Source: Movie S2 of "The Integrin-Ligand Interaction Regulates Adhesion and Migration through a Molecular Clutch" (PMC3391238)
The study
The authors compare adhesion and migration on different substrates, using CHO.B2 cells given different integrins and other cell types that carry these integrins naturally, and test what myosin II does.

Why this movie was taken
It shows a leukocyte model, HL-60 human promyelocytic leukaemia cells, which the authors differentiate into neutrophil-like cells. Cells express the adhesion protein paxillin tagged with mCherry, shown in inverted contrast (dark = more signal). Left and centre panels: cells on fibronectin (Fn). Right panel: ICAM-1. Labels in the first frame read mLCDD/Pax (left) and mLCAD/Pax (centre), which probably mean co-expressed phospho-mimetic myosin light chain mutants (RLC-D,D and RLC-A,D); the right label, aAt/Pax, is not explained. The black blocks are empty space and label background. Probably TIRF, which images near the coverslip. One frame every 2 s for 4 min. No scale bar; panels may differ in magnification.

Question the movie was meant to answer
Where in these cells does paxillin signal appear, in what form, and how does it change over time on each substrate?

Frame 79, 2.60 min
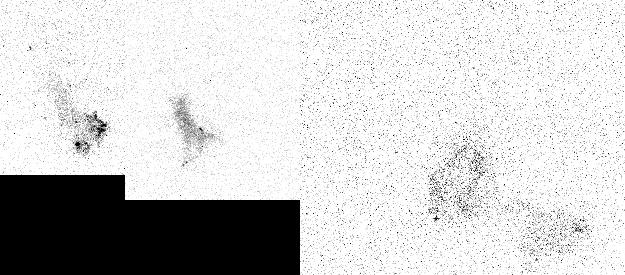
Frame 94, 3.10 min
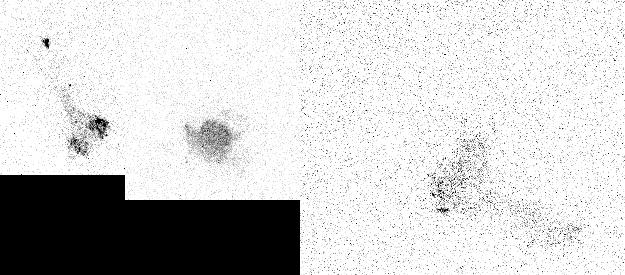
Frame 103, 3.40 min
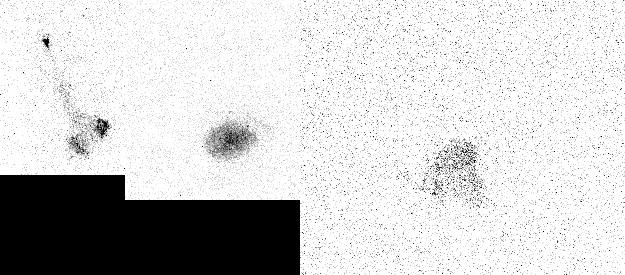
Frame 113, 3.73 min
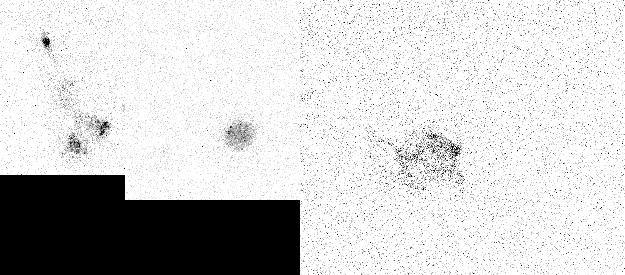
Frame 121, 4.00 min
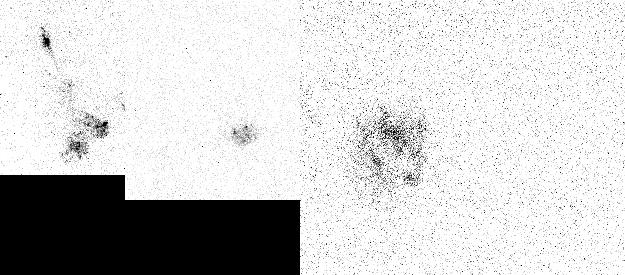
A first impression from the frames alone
Arm-end contact slips inward and condenses, disperses, and only then the arm snaps back. Seen: from about 3.00 min the arm end creeps inward with its paxillin density, which is strongest near 3.23; the density disperses by 3.27 and most of the arm has recoiled by 3.30. The order (slip, densify, disperse, recoil) is resolved across frames. Inference: a probable β2-integrin contact is dragged and compacted under load until it fails, so failure is mechanical rather than a slow prior loss of paxillin. Alternative: the end gets thicker as it slides and then peels off the glass.

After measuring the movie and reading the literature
Sliding foot of a migrating cell lets go
In this movie three of four trailing contacts slid inward before letting go, but only one grew denser while sliding and all four had already lost adhesion-protein signal, so the proposed purely mechanical failure is not shown.

The tests that would establish mechanical failure (membrane marker, tagged β2 integrin, traction, myosin inhibition) cannot be run on this movie. The one that can, whether signal is kept until release, came out against the claim.

I measured four releases in three HL-60 cells with one aperture: the reported ICAM-1 arm, an earlier upper contact of that cell, and one tail in each fibronectin cell. Sliding preceded release in 3 of 4. Density rose during the last seven frames in 1 of 4, the reported arm, and fell in the other three. The 10-px integral rose significantly in none. Net signal loss came before release in 4 of 4.

In the reported arm the slide and snap are real. The tip crept inward from 2.33 min, sped up after 3.0 min, moved 40 px between 3.27 and 3.30 min, and the arm was gone at 3.33 min. Its end became denser, from 37.5 to 62.7 against noise of about 3, though the window was chosen afterwards and 57.4 had been reached at 2.5-2.7 min. The 10-px integral stayed flat, so signal concentrated rather than grew. A thickening or peeling foot would look the same.

Prior loss is clear in this arm. Its spot integral fell about 26%, and its signal relative to the cell's other lobe fell by about a third before the fastest slide, with the lobe stable, so bleaching is not the cause. Slow creep had begun before this loss, so loss did not precede all sliding. 'Disperse, then recoil' is not resolved: the dense end vanishes in a single frame in which the tip has already jumped.

The other events disagree with one fixed order. The upper contact compacted partly at first, then lost signal as it slid. The centre tail brightened in place, dimmed and broke with 1 px of movement, leaving a remnant. The left tail slid while fading; a hint of brightening from the peak tracker did not hold in the unbiased aperture. The label suggests myosin mutants in the fibronectin cells, so substrates are not compared.

The source paper names 'touch, hold and release', and the figures opened do not measure it. Tension rupture of T-cell rear contacts on ICAM-1 is the nearest opened result; sliding coupled to weakening and disassembly is known in focal adhesions. What is left is one contact that grew denser as it slid. The best reading, inferred for these four releases only, is weakening followed by yielding.

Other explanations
1. The reader's: drag and compaction under load until mechanical failure, without prior paxillin loss. For: density rises during the slide in the reported arm (1 of 4). Against: density falls in 3 of 4, and signal is lost beforehand in 4 of 4, including this arm. About 10% as stated; load may still contribute.
2. Geometry: the foot narrows, thickens or peels, and TIRF signal follows shape. For: flat local integral while density rises. Against: RMS arm width shows little clear narrowing, 8.3-10.2 px for f92-98, a coarse measure. Needs a membrane marker, absent here. About 30%, and may coexist with the best explanation.
3. Noise or display: clipping and a post hoc window. Against: rise of 25 against noise of 3, largest of 22 windows. About 5-10% for the densification; under 1% for slide and recoil.
4. Motion blur as the cause of the 'dispersal' frame: the spot moved about 11 px between frames; exposure unknown. About 50% for that step alone.

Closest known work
Nearest opened: PMC2994845 (opened in part). T cells on ICAM-1: LFA-1 trailing adhesions need calpain 2; when it is blocked the rear elongates until tension ruptures the link. Same: β2-ligand rear contact and release by rupture. Differs: T cells, LFA-1 label, no paxillin series in the passages read. 
PMC11217342 (opened in part): contractility makes focal adhesions slide while disassembling; its model has slip when pulling force exceeds adhesive strength, and other components decline before vinculin. Same: weakening, slip, loss. Differs: optogenetic KANK1, focal adhesions.
PMC3391238 (source, opened in part): names touch, hold and release in this movie.
PMC8007706 (abstract only): inward-sliding adhesions with enhanced paxillin dissociation in a β3 mutant. PMC3808352 (abstract only): filamin-A and RhoA in uropod retraction.
Left as new: only the paxillin time course of individual HL-60 releases, one of them with densification during the slide.

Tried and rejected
Peak-following tracker (upward-biased; jumped at f86-87) replaced by a smoothed-path aperture. Upper-left background (impossible negative sums) replaced by local background. Paxillin gain at the arm tip: rejected, integral flat. Separate dispersal step: unresolved. General order: rejected, 0 of 4. Bleaching as cause of arm loss: rejected, lobe stable. CHO ICAM-1 panel as replicate: no release found. An apparent rise in D seen by the peak tracker (r3 46 to 70, f13-23) was not upheld over its last 7 frames in the smoothed aperture (r3 rho -0.07, r5 -0.82). In B the r5/r10 concentration index rose 0.42 to 0.55 (f8-17) and then fell to 0.36 by f19, so partial early compaction there reversed before release. Not possible here: membrane marker, tagged β2 integrin, traction, myosin inhibition.

